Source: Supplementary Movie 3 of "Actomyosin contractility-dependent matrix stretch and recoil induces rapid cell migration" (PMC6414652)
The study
The authors electrospin dextran methacrylate fibres, coupled to the adhesive peptide cRGD, into thin matrices suspended over microfabricated wells. They vary fibre alignment and stiffness independently, film single cells migrating, and ask how the matrix affects movement. Cells cannot enzymatically degrade these fibres.

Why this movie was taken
Most of the study's migration imaging is fluorescence at 10-min intervals, to limit phototoxicity. This movie uses transmitted light to view the cell and matrix at much higher time resolution. It shows NIH3T3 mouse fibroblast migration in an aligned matrix of intermediate stiffness (about 6 kPa), with no drug treatment mentioned. It is a single greyscale panel with no fluorescent marker; contrast comes from the cell and fibres themselves. 5x magnification, one frame per second, 11 frames; the printed clock runs from 0 to 10 seconds. Scale bar 50 µm.

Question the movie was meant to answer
On a time scale of seconds, do the cell and the surrounding matrix change position or shape, and if so how fast and in which direction?

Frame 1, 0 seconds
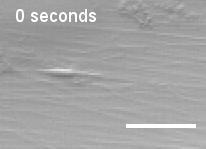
A single NIH3T3 fibroblast sits on a suspended sheet of parallel dextran methacrylate fibres, stretched along them into a spindle about 45-50 µm long and only a few micrometres wide. The thicker, high-contrast part is probably the cell body with its nucleus. A thinner process tapers away from it along the fibre axis, but one frame cannot say whether this is a leading protrusion or a trailing tail.

Fibroblasts grip such fibres through integrins that bind the cRGD peptide, and those adhesions connect to actin and myosin II. In other settings, contact guidance by aligned fibres confines adhesions and protrusions to one axis, producing this uniaxial shape. Actin polymerisation extends the front, while myosin pulls on the adhesions and must eventually release the rear. Because the cell cannot digest these fibres, it has to move along them or deform them.

At about 6 kPa the fibres may bend or stretch under traction and store elastic energy, though no displacement can be judged yet. Fibroblasts typically crawl at well under a micrometre per minute to about one, so steady crawling should be almost invisible over 10 seconds. Any clear shift would point to a faster mechanical event, and whether nearby fibres move with the cell will help identify it.

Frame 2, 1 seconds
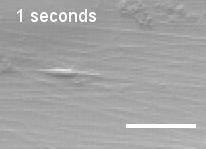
The fibroblast holds its place and shape over this second. Both tips of the spindle, the thick cell body and the thin process stay where they were to within about a micrometre, and the neighbouring fibres show no consistent displacement toward or away from the cell. Slight changes in fibre texture are no larger than frame-to-frame flicker.

This fits a cell whose adhesions are holding, with any myosin-driven pull balanced by tension in the fibres, though an unmoving frame pair cannot show how much tension is present. It does not mean that migration has stopped: at typical crawling speeds the cell would advance only about 0.02 µm in a second, far below what can be resolved here, and actin could be turning over unseen. What it does argue against is an abrupt adhesion release or fibre recoil of more than about a micrometre in this interval. Which end leads is still undecided.

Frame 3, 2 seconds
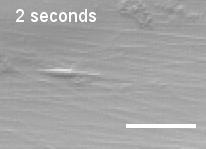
The fibroblast is still holding its position and spindle shape. Both tips, the cell body and the thin process stay within about a micrometre of where they were, and the aligned fibres beside the cell are neither drawn toward it nor spring away. The fine fibre texture varies a little, but in no consistent direction, so it is not evidence of matrix strain.

Two quiet seconds in a row suggest that the integrin–cRGD adhesions are probably holding a near-steady load, with contractile pull matched by elastic resistance in the fibres. A relaxed cell exerting little force would look the same, because static fibres do not reveal their tension. Crawling by actin-driven extension would also remain hidden, at only some hundredths of a micrometre so far. The frames therefore still cannot separate a slow crawler from a cell loading its matrix before a sudden release, nor show which end is the front.

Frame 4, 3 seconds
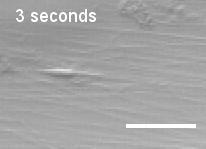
The fibroblast remains anchored through a third second, with no resolvable advance, shortening or recoil. Both tips and the junction between the cell body and thin process keep their places to within about a micrometre, and the fibres alongside and beyond the tips show no shared shift toward or away from the cell. The contrast along the cell's flank is also steady, so there is no sign of a shape change.

The adhesions at both ends are therefore probably still engaged. If the rear had let go under high tension, the cell would be expected to shorten quickly and nearby fibres to spring back, and neither is seen. Myosin could still be slowly raising the load through sub-resolution fibre strain, but a cell under low, steady tension would look the same. The leading end remains undecided.

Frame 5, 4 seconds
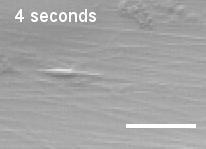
The fibroblast is still holding on, with no resolvable advance, shortening or recoil in this second. Both tips, the thick cell body and its junction with the thin process keep their places to within about a micrometre. The fibres beside the cell and beyond its tips are neither gathered toward it nor released. The faint differences at one tip and along the flank are no larger than earlier flicker, so they do not show a protrusion extending.

The integrin–cRGD adhesions therefore probably continue to hold, and no sudden, large loss of grip is visible. Actin assembly could still be extending either end: at about 1 µm per minute, four seconds would add only about 0.07 µm, well below what this image can resolve. The cell could be crawling slowly, pausing, or building tension before a release. This interval does not favour one over the others, and the front remains unidentified.

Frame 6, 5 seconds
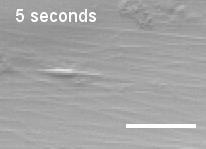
The fibroblast stays anchored, with no resolvable advance, shortening or recoil in this second. Both tips and the cell body hold their places to within about a micrometre, and the fibres alongside are neither drawn in nor released. The thin process looks slightly fainter, but only by about as much as its earlier flicker, and its outline does not move, so this is not evidence of thinning or retraction.

The cell and its matrix therefore probably remain close to mechanical balance, with integrin–cRGD adhesions still holding at both ends. One micrometre in a second is still about 60 µm per minute, so this interval excludes only a fast jump or snap-back. Ordinary actin-driven crawling, or myosin slowly straining the fibres, would remain hidden. The cell could equally be under little tension, and its front is still unidentified.

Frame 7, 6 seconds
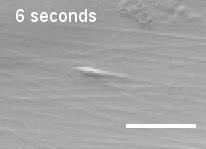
The fibroblast jumps along the fibre axis, probably because its rear adhesions gave way and stored tension was released. The rear moves about 25 µm and the tip of the thin process about 18 µm in the same direction, so the cell shortens from about 47 to 40 µm and tilts slightly. The thin process is therefore the leading end for this movement. At 18-25 µm/s on average, it is over a thousandfold faster than typical crawling, too fast for actin assembly.

The matrix jumps too. Fibres along one flank of the cell's path, out to about 45 µm ahead of its front, shift about 10-12 µm forward with the cell, while those ahead on the other flank move 2 µm or less. Behind, fibres on that other flank slip about 1-2 µm backward and about 2 µm in toward the cell's former axis, and a clumped patch beyond the rear disappears. Fibres farther out to the sides ahead and the debris stay put, which argues against stage drift.

Rear retraction alone would not carry the front forward. Fibres ahead, stretched back toward the cell, probably recoiled and pulled the still-gripping front along. The front outran the fibres tracked, so fibres on its own axis may have moved farther, or its adhesions partly slipped. This makes the low-tension explanation for the quiet seconds less likely.

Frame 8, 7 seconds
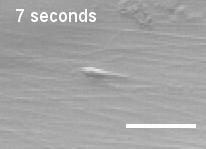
The fibroblast's rear keeps catching up while its front holds, so the fast jump is giving way to a smaller retraction. The rear tip draws in by about 5-6 µm toward the leading process, whose tip stays put to within about a micrometre, and the cell shortens from about 40 to 34-35 µm. The thick body shifts forward less than its tail does, so most of the shortening is at the back.

The halted front suggests that the fibres ahead have largely finished recoiling, with the front adhesions probably still gripping. The remaining shortening is probably viscoelastic recoil of the stretched rear, perhaps helped by myosin or by the last weak attachments letting go; the frames cannot separate these. At about 5 µm/s it is at least fourfold slower than the jump, yet still far faster than crawling. Fibre texture just behind the cell changes faintly, too little to measure further matrix recoil, while more distant fibres stay almost in place.

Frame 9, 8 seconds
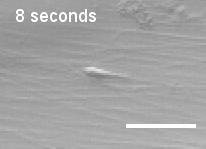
The fibroblast's retraction is dying away: its rear draws in by only about 2-3 µm this second, roughly half the previous step, while the leading tip holds to within about a micrometre. The cell shortens to about 32-33 µm, and its thick body edges forward slightly.

The rear's slowdown, from about 25 to 5-6 to 2-3 µm in successive seconds, resembles damped relaxation, with stored tension driving movement against drag from the cytoplasm and any remaining attachments. Myosin may help take up the slack, but three intervals cannot separate active contraction from passive recoil. The holding tip suggests that the front adhesions still grip and now bear against fibres that have largely settled. A fibre streak a short distance behind the cell stays in place, and the other texture changes there have no consistent direction, so any further matrix recoil is below what can be resolved. No new protrusion is visible at the front.

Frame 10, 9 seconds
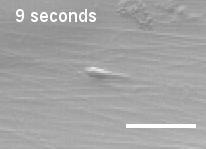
The fibroblast's retraction has almost run out: the rear draws in by only about 1-2 µm while the leading tip holds to within about a micrometre, leaving the cell about 31-32 µm long. The thick body moves forward by a similar amount to the rear, so the cell is still gathering toward its front grip rather than advancing as a whole.

The steps continue to shrink, as expected if most of the stored tension has been spent and the cell is nearing a new balance between contraction, front adhesions and fibre resistance. Myosin could still be contributing to this last shortening. A small bright speck is now clearer just behind the rear. It could be a remnant of the tail, a retraction fibre or a bunched matrix fibre, and one frame cannot decide. The fibre streak farther behind stays in place, so no further matrix recoil is resolved, and the front shows no new protrusion.

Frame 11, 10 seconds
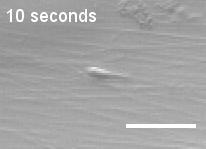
The fibroblast has nearly settled into its new position, with little stored tension left to drive movement. Its rear draws in by at most about 1 µm, near the resolution limit, and its leading tip holds to within about a micrometre, leaving a cell about 30-31 µm long. The front adhesions probably still carry the cell against fibres that have stopped recoiling, since fibres ahead and the streak behind stay put. The speck persists about 4 µm behind the rear and has edged forward about 2 µm with it since 8 s. It is therefore probably tethered to the cell, as a tail remnant or a fibre still being pulled, though the shift is only just resolvable.

Across the movie, the cell held still for five seconds, jumped within one, then shortened in shrinking steps. Its front ended about 18 µm ahead and its rear about 35 µm ahead, a distance that would take tens of minutes of ordinary crawling. Fibres ahead on one flank sprang forward during the jump, which fits a slingshot-like release of elastic energy stored in cell and fibres. Tension was never measured, and one event cannot show whether the cycle repeats.

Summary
A fibroblast on suspended fibres it cannot digest grips them through integrin–cRGD adhesions and, in general, pulls on them with myosin. If those adhesions hold, cell and fibres can store elastic energy. From 0 to 5 s this NIH3T3 cell kept a spindle shape about 47 µm long, with no movement above roughly 1 µm. Between 5 and 6 s it jumped along the fibre axis toward its thin process, the rear by about 25 µm and the front by about 18 µm, most likely because the rear adhesions failed. Fibres ahead on one flank sprang about 10-12 µm forward in the same second, so recoiling matrix probably pulled the still-attached front. From 6 to 10 s the front and the fibres ahead held while the rear drew in by shrinking steps, leaving a cell about 31 µm long with a compact body. This later phase resembles viscoelastic relaxation, perhaps with myosin helping. Traction, adhesions and myosin were not imaged, so the mechanism is inferred.

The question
Yes for both cell and matrix. Both were still from 0 to 5 s. Between 5 and 6 s the cell translocated and shortened toward its thin process, averaging about 18 µm/s at the front and 25 µm/s at the rear; peak speed could be higher, because one frame interval spans the jump. Rear retraction then slowed from about 5-6 to 1 µm/s or less. The net shift was about 18 µm at the front and 34-35 µm at the rear (compare 5, 8 and 10 s). The matrix moved unevenly in the jump. Fibres beside the cell's path on one flank, up to about 45 µm ahead of it, shifted about 10-12 µm forward, and those ahead on the other flank 2 µm or less. Behind the cell, fibres on that other flank slipped about 1-2 µm backward and about 2 µm toward the cell's former axis. Fibres farther out to the sides ahead and a debris cluster stayed put, arguing against stage drift. After 6 s the tracked fibres ahead crept by less than about 0.5 µm per second. Fibres directly on the cell's axis cannot be tracked, and the cause of release is not shown.

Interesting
1. Matrix behind the cell may also recoil. A clumped patch behind the rear is present through 5 s but gone at 6 s and after. Bunched fibres may have sprung backward out of view or straightened; in another movie of this study, with fluorescent fibres, fibres bunched around a cell disperse between the frames spanning its jump. Confidence is moderate, since refocusing could also hide the patch. Test: bead-labelled fibres, a wider field and faster imaging.

2. Release has two phases, a jump of cell and nearby fibres together, then slower rear shortening against a fixed front and settled fibres. Fibre recoil probably dominates first and cell relaxation second. I am confident of the phases, less so of the causes. Test: laser-cut the rear attachment with and without blebbistatin, tracking cell and fibres.

3. A speck about 4 µm behind the rear is visible from 8 s and edges forward about 2 µm with it. It is probably tethered to the cell, as a tail remnant, retraction fibre or pulled matrix fibre. It differs from the torn rear piece in this study's paxillin movie, which moves backward with the matrix. Test: membrane and paxillin labels with fluorescent fibres, at higher magnification.

